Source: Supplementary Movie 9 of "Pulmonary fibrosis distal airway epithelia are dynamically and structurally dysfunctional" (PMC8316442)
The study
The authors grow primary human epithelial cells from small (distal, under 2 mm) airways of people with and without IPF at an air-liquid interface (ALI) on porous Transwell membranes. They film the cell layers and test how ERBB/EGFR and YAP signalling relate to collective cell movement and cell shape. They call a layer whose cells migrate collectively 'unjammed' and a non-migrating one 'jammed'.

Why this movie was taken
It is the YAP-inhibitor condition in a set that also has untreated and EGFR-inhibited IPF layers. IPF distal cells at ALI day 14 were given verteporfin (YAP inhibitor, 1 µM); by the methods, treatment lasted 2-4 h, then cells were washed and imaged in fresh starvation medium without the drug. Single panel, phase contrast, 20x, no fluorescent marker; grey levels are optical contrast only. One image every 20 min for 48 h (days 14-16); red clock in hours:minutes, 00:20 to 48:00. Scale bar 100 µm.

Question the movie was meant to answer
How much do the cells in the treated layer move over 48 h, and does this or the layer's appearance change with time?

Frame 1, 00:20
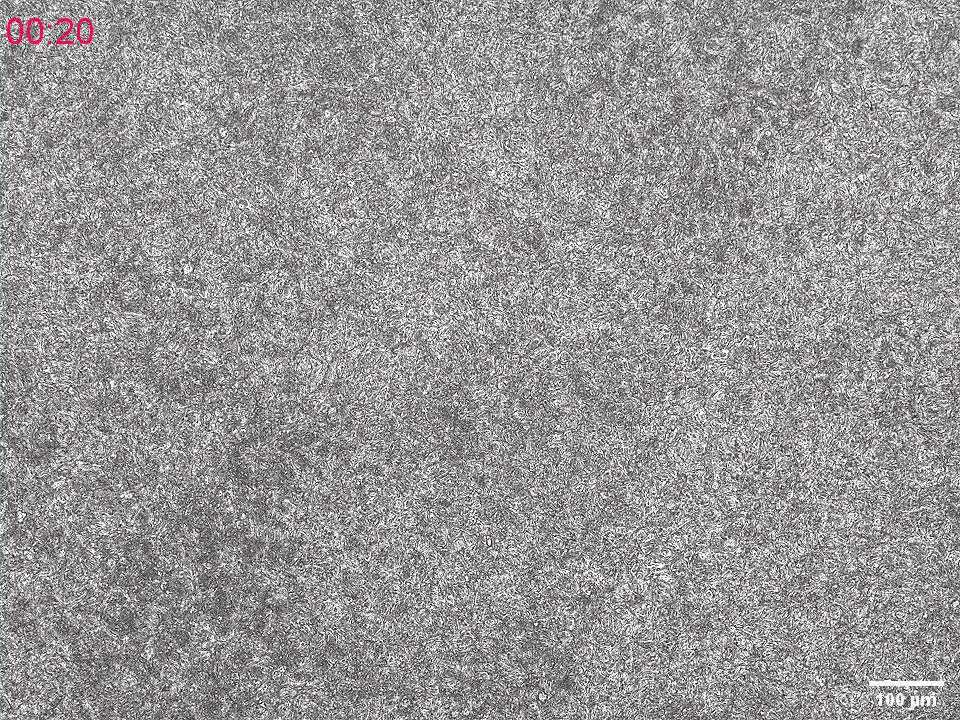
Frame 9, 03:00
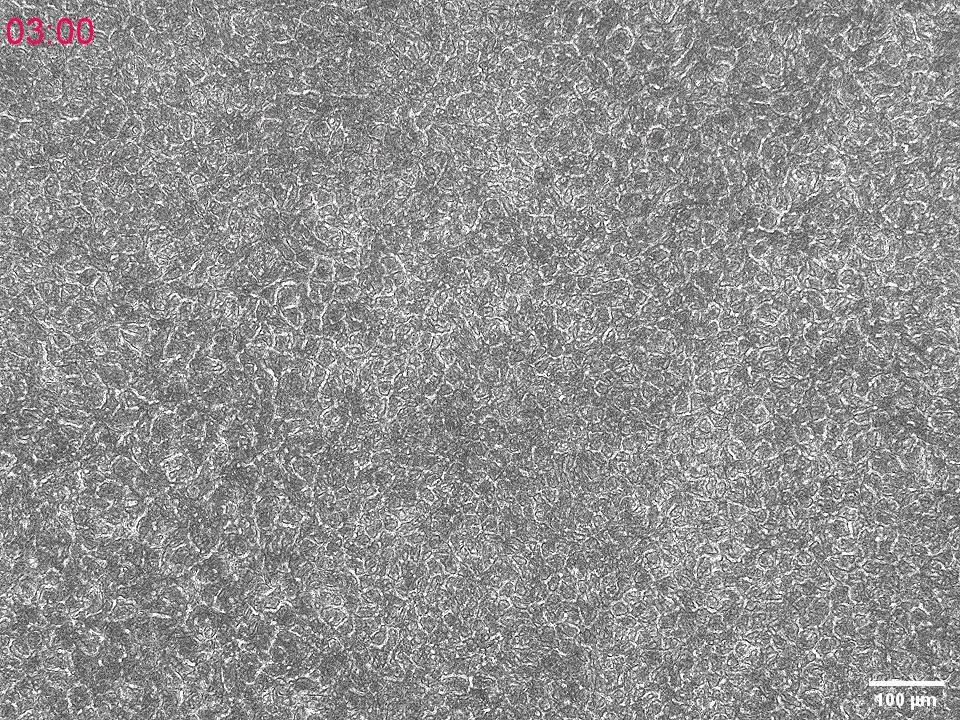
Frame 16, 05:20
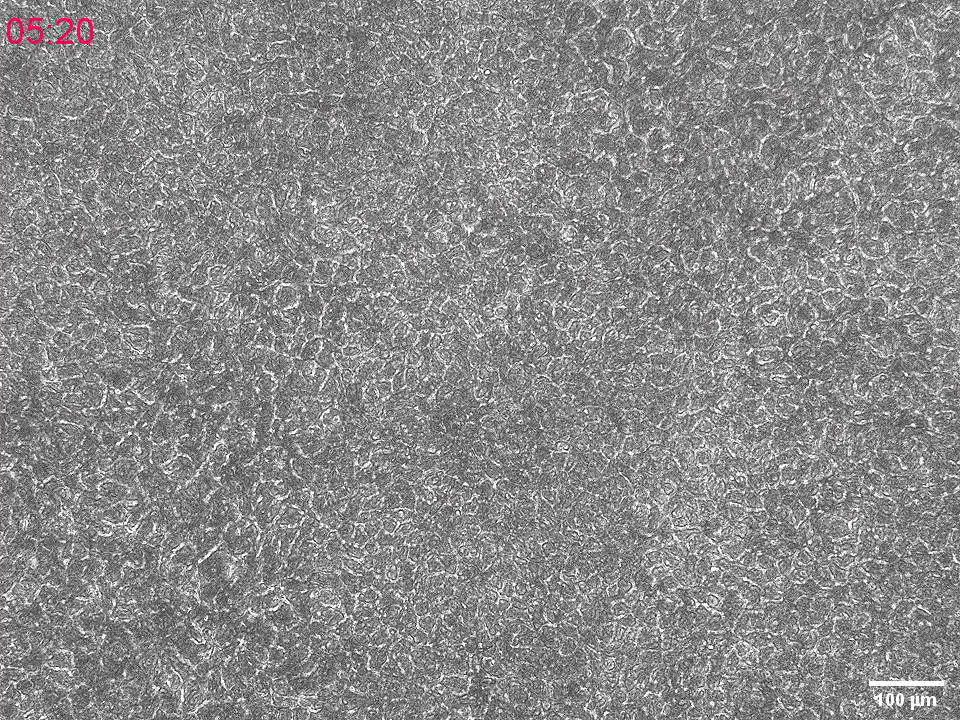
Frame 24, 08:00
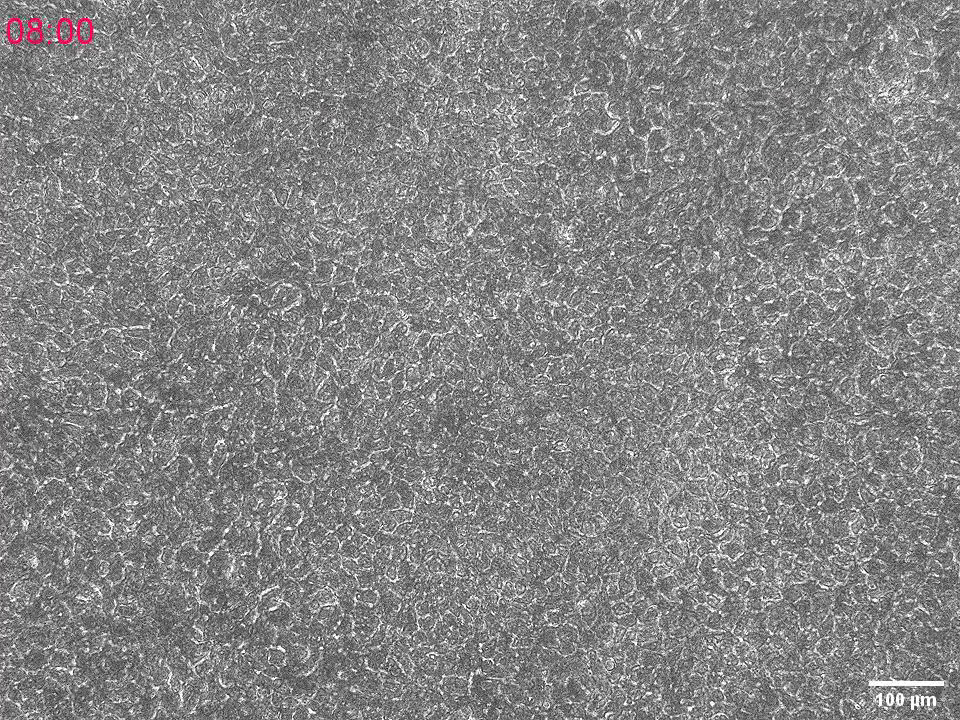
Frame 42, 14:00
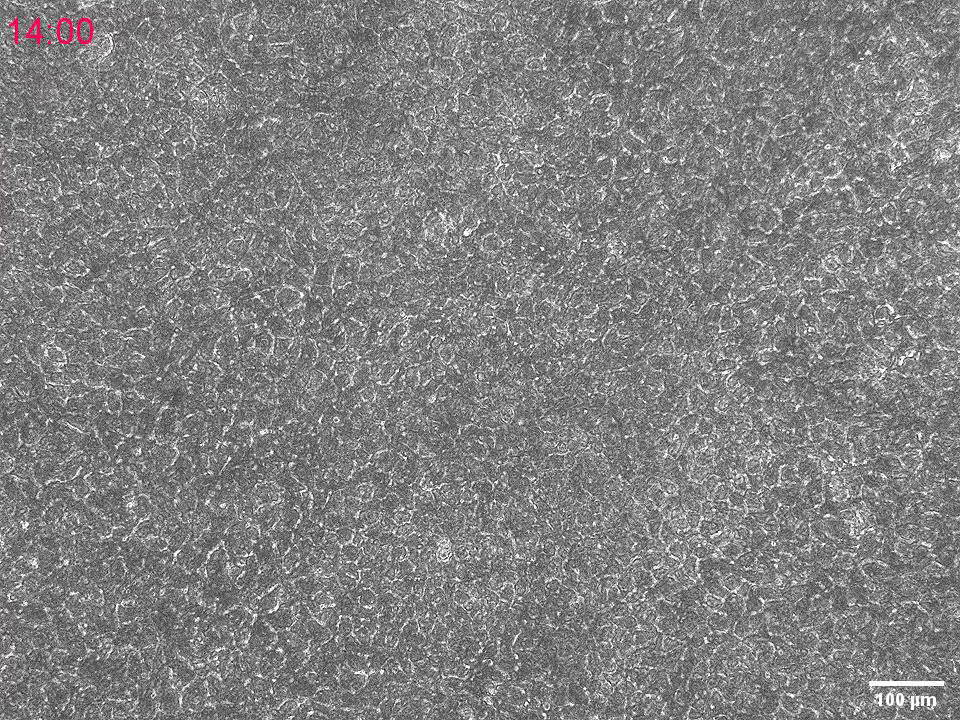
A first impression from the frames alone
The layer is arrested from the first trackable hours and does not recover over 48 h without drug. Seen: no streaming or swirl at any time; cell-sized regions shift by a median of about 1-2 µm per five to six hours, and the last six hours are as still as the early ones. From the notes: the untreated IPF layer streams by 15-25 µm every 20 min. The surprise is that a 2-4 h exposure is followed by stillness with no sign of return. Inference: if reversible YAP-TEAD block were the only cause, some recovery might be expected as the drug clears. Candidates are a jammed state that sustains itself once entered, retained drug, or lasting protein damage. Verteporfin is a known photosensitiser, so repeated imaging light could prolong its action.

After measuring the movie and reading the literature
Brief YAP-inhibitor dose leaves lung cells still for days
Airway cells from a fibrotic lung stayed still for two days after a few hours of drug, but the same paper already states and plots that this stillness lasts six days after one dose.

Three tests cannot be run on this material: when the arrest began, whether this well moved before treatment, and whether a vehicle-washed well would also be still. The cause is therefore not seen here; only the stillness is.

The stillness is real. In 143 of 143 consecutive frame pairs the median local movement is below 1 µm per 20 min; in untreated IPF cells and AREG-treated control cells it is below 1 µm in 0 of 72 pairs each. Over six hours, 56 of 63 windows are below 1 µm; the seven exceptions reach at most 1.8 µm, and some of them have poor matching. A fixed pattern is not holding the match: streaming layers lose all correlation and an artificial warp is recovered. Absolute values depend on a scale bar that may disagree with the Methods pixel size by 1.8-fold. The layer is still but not frozen, as border texture changes over a day.

The first reader's 'as still as the early hours' is slightly off: movement declines, from 0.75 to 0.46 µm per six hours between first and last thirds. Noise does not explain this, but EGFR-inhibited and untreated control layers decline too, so it is not a verteporfin effect.

The paper already reports the finding. Fig. 3a is flat for about 50 h. Supplementary Fig. 8r is flat for 144 h after a single treatment with verteporfin and other inhibitors, and the text says jamming 'persisted for >144 h after only the initial treatment'. The proposed longer filming with YAP and CTGF readouts is thus largely done.

Of the reader's explanations, lasting verteporfin or light damage is the weakest: the EGFR inhibitor does the same in 63 of 63 windows, and verteporfin leaves COPD layers moving. The chemistry itself is real. At 48 h YAP is out of the nucleus and CTGF transcripts are low; secreted AREG is also at control level after YAP inhibition. That fits a broken AREG-EGFR-YAP loop, as described in cervical cancer cells, but it fits drug still present just as well. I favour the loop because four different small molecules all give 144 h of stillness. This is inference.

What remains open is whether adding AREG to a washed, arrested layer restarts it. The observation itself is already published, so the score is low.

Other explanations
1. Retained or slow-clearing drug (about 25%). For: one PBS wash, no further medium change before 48 h; pathway output stays low at 48 h, as continued inhibition would give. Against: four different small molecules would all have to act for 144 h. Not measured in any source read. The AREG antibody trace is not washout evidence: the antibody stayed in the medium.

2. Verteporfin-specific light damage or protein cross-linking (about 5% as main cause). For: verteporfin cross-links p62 via singlet oxygen, with light or heat; ambient light drives cross-linking, mainly during sample handling. Against: AG-1478 gives the same stillness (63 of 63 windows); verteporfin does not arrest COPD layers (Supplementary Fig. 12i, 3 donors); TEER rises to 144 h, though TEER was the authors' only viability proxy and a dark control is missing.

3. This well already still, or stopped by starvation, washing or maturation (about 10% for this movie). For: no pre-treatment frame and no vehicle movie; control layers jam unaided by day 8; all three still movies quieten with time. Against: donor-averaged untreated IPF keeps roughly 17-30 µm/h for 144 h.

4. Measurement artefact (under 5%): against it, checks.

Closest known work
Nearest: PMC8316442, the source paper (opened). Same result, for longer (144 h), with 4 donors and more inhibitors. Left as new: nothing about the stillness itself; only why it persists is untested.
PMC4644376 (opened): AREG/EGFR/Hippo/YAP positive loop in cervical cancer cells, AREG lowered by verteporfin. Differs: no jamming, no washout passage returned.
PMC9225343 (opened): verteporfin lowers desmosomal proteins and cohesion in keratinocytes. Differs: opposite effect on integrity, no arrest after washout in the passages read.
PMC4262463 and PMC13592631, both opened: verteporfin cross-linking and light; no epithelial motility in the passages read.
PMC13213797 and PMC7026004 (openings only): airway jamming and unjamming, not inhibitor washout.

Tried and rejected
Late recovery: not found; the last 12 sampled 6 h windows are 0.33-0.52 µm. Quietening as a verteporfin effect: rejected, since EGFR-inhibited and untreated control movies do it too. Quietening as noise: noise-matching raises late values only to 0.43-0.60 µm, below the early 0.95-1.14; a focus change is not fully excluded (contrast SD 17.1 to 13.3). Fixed pattern: rejected. Drift: removed. Repeated frames: none. 32 px blocks: same trend, 0.99 to 0.51 px per 6 h, but only 60% matched early. Onset of arrest: cannot be tested. Scale mismatch between bar and Methods: noted, unresolved. Movies 1, 2, 3 and 6 not opened (limit of 5).

